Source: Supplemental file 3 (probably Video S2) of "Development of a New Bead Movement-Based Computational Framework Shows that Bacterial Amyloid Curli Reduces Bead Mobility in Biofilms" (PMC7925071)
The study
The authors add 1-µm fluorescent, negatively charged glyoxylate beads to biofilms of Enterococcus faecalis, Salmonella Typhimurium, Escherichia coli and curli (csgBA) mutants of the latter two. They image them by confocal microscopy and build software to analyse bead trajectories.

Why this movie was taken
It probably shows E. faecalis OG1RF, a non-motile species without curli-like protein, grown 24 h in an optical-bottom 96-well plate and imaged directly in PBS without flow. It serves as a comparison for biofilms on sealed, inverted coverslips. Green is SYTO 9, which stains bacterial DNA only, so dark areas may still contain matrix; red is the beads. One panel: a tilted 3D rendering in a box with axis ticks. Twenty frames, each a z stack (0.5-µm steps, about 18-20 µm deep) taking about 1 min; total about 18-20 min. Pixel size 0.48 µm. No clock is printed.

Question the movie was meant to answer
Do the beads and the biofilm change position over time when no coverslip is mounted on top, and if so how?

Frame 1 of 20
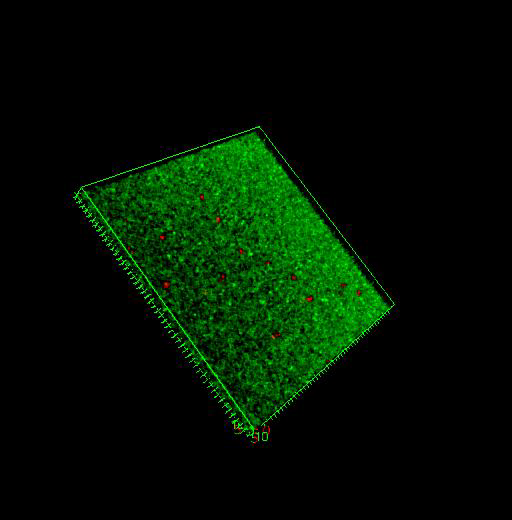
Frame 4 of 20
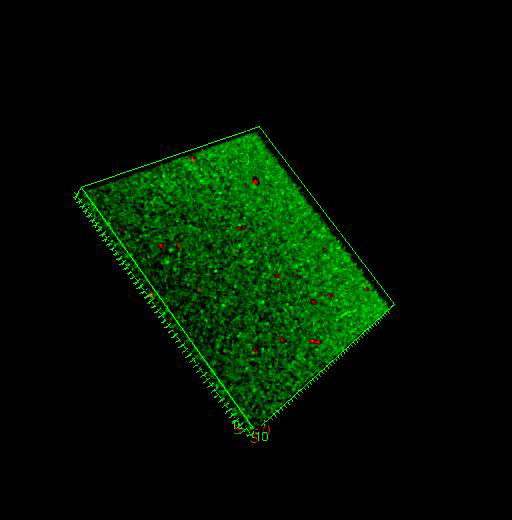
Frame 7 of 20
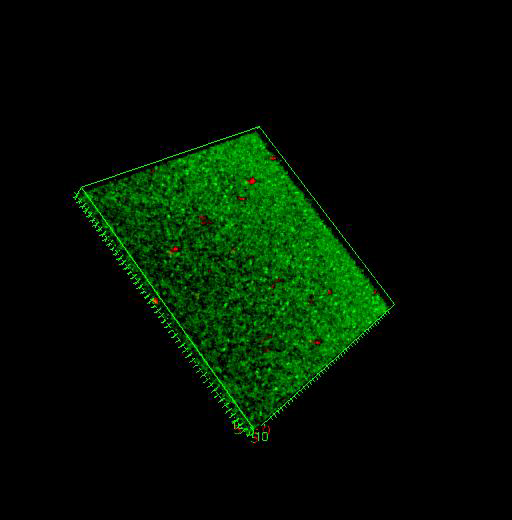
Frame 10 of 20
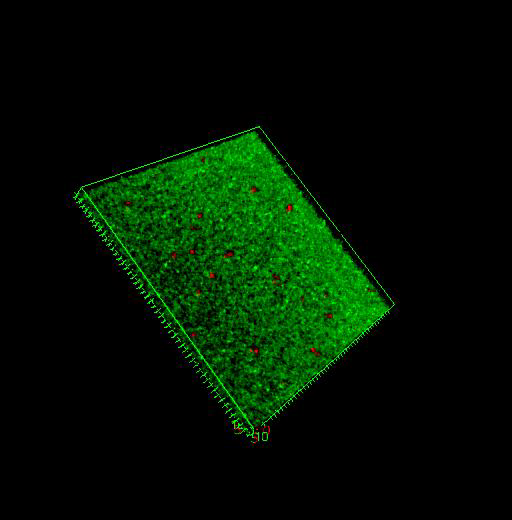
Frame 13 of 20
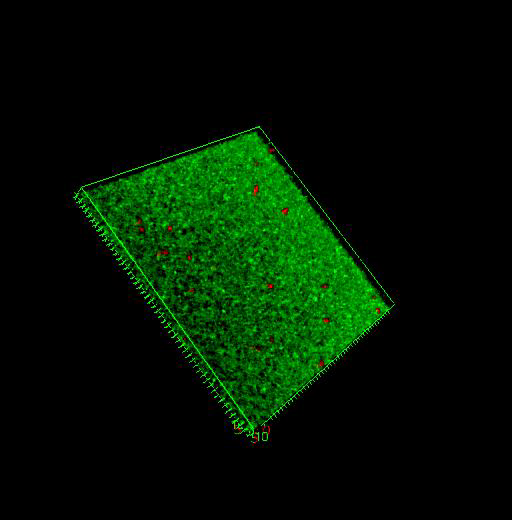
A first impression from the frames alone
Visible beads increase along with SYTO 9, as if cells and beads arrive together. Seen: SYTO 9 rises about 35% (noted earlier, more in the sparse part), and the number of visible beads rises too. In the close-up region I count by eye about seven in frame 1 and about a dozen in frame 20. Inference: more dye binding could brighten cells but would not add beads, so part of the rise may have a common cause. Cells and beads may settle from the PBS into the layer, or the imaged slab may drift in depth to include more of both. Settling would mean the lawn is still being built from suspended cells during imaging. Stronger filling of the sparse part would fit suspended cells or loose sediment spreading into gaps.

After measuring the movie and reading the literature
Biofilm brightens, but beads barely increase with it
In this one movie of an Enterococcus faecalis biofilm the green cell signal rises by about 29%, but the small bead increase comes from the opposite, denser end and largely from beads at two spots there, so joint arrival of cells and beads is not shown.

First, what could not be tested: settling and focus drift differ in their depth profiles, and one tilted projection does not give those. The cause below is therefore inferred, from one movie.

The lawn does brighten. Green rises in 4 of 4 quarters, x1.54 in the sparsest and x1.14 in the densest, about 29% on average. In three other movies, including E. faecalis under a coverslip, SYTO 9 falls to 0.71-0.78, as bleaching would do. The rise is nearly the same absolute amount over the sparser two thirds, with constant texture contrast. That looks like extra material along the line of sight or added haze, though the rendering is nonlinear.

The bead half is much weaker. Beads go from about 18 to 21 per frame, significant at 2 of 4 thresholds, with total red flat. Synthetic beads were recovered equally well early and late. Where the increase lies matters most. The dense third, where green gains least, rises in 8 of 8 detector settings. The sparse third, where green gains most, rises in only 2 of 8, both borderline; that small rise speaks for the first reader, but weakly. When the spots of two slow late beads are left out, the dense rise is not significant in any setting; this exclusion was made afterwards and favours that result. One of these beads moved 1.4 px in 12 frames, and the paper already describes beads trapped near the glass in wells. Cells and beads arriving together is not supported.

What raises green? The dark margin between lawn and box narrows steadily, to about half a pixel, with 15 of 16 edge segments moving outward, against 6 of 16 under the coverslip. That fits a z drift of about a micron, or an equal real thickening. Against both, an intensity remapping predicts a similar change, and the side wall does not simply translate. I favour focus drift (about 50%), then thickening or settling (25%), then changing dye signal (20%). Washing off planktonic cells and loose beads argues against much settling but does not exclude later shedding.

The paper reports fluid biofilm and trapped beads, but I found no plot of green or bead number over time. One practical point remains: SYTO 9 intensity, used there as cellular density (Fig 6), changes with time in this movie.

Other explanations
(1) Real thickening, loosening or settling of cells, about 25%. FOR: the same edge movement (15 of 16 segments); the lawn is fluid (texture correlation 0.22 at 1 frame, about 0.09 at 10); Stokes speeds of roughly 2 µm/min for 1-µm cells and beads would bring in material if any is suspended (inference). AGAINST: planktonic cells and loose beads were washed off before imaging; total red is flat; beads do not rise where green rises most in 6 of 8 settings.
(2) More SYTO 9 signal per cell, passed through a nonlinear rendering, about 20%. FOR: dye was given for only 1 min in the well, then washed, and an intensity mapping explains much of the edge change. AGAINST: texture contrast does not grow and the brightest pixels hardly rise.
(3) Display or gain change, about 5%: the rise is smooth and red is unchanged.
For the bead rise alone (judgement): a few beads stopping or lingering at the dense end, about 50%; drift bringing surface-trapped beads into view, about 25%; chance from about 20 recurring beads, about 25%.

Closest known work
Nearest opened: PMC7925071 (source; same movie). Same: bead mobility and beads trapped near the glass. Left over: only the unreported time course of green and of bead number, in one movie. PMC10022679 (opened): axial drift in 3D time-lapse is common and correctable; same kind of artefact, different samples. PMC10383686 (abstract only): gravity concentrates E. coli at the lower surface; bare surfaces in microfluidics, not a mature lawn. PMC7494787 (opened by keyword, no passage on kinetics found): does not test this.

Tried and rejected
First mask was misplaced and its counts discarded. Lateral drift: no useful shift in 7 of 7 sampled frame pairs. Pure gain and lateral shift of the gradient fit worse than an offset. Early undercounting of beads: not supported by injection. Half-maximum edge positions at left and bottom could not be measured. Bead slowing (fraction re-found within 5 px, rho 0.47, p 0.044) is weak and shared with the same few slow beads; not claimed.

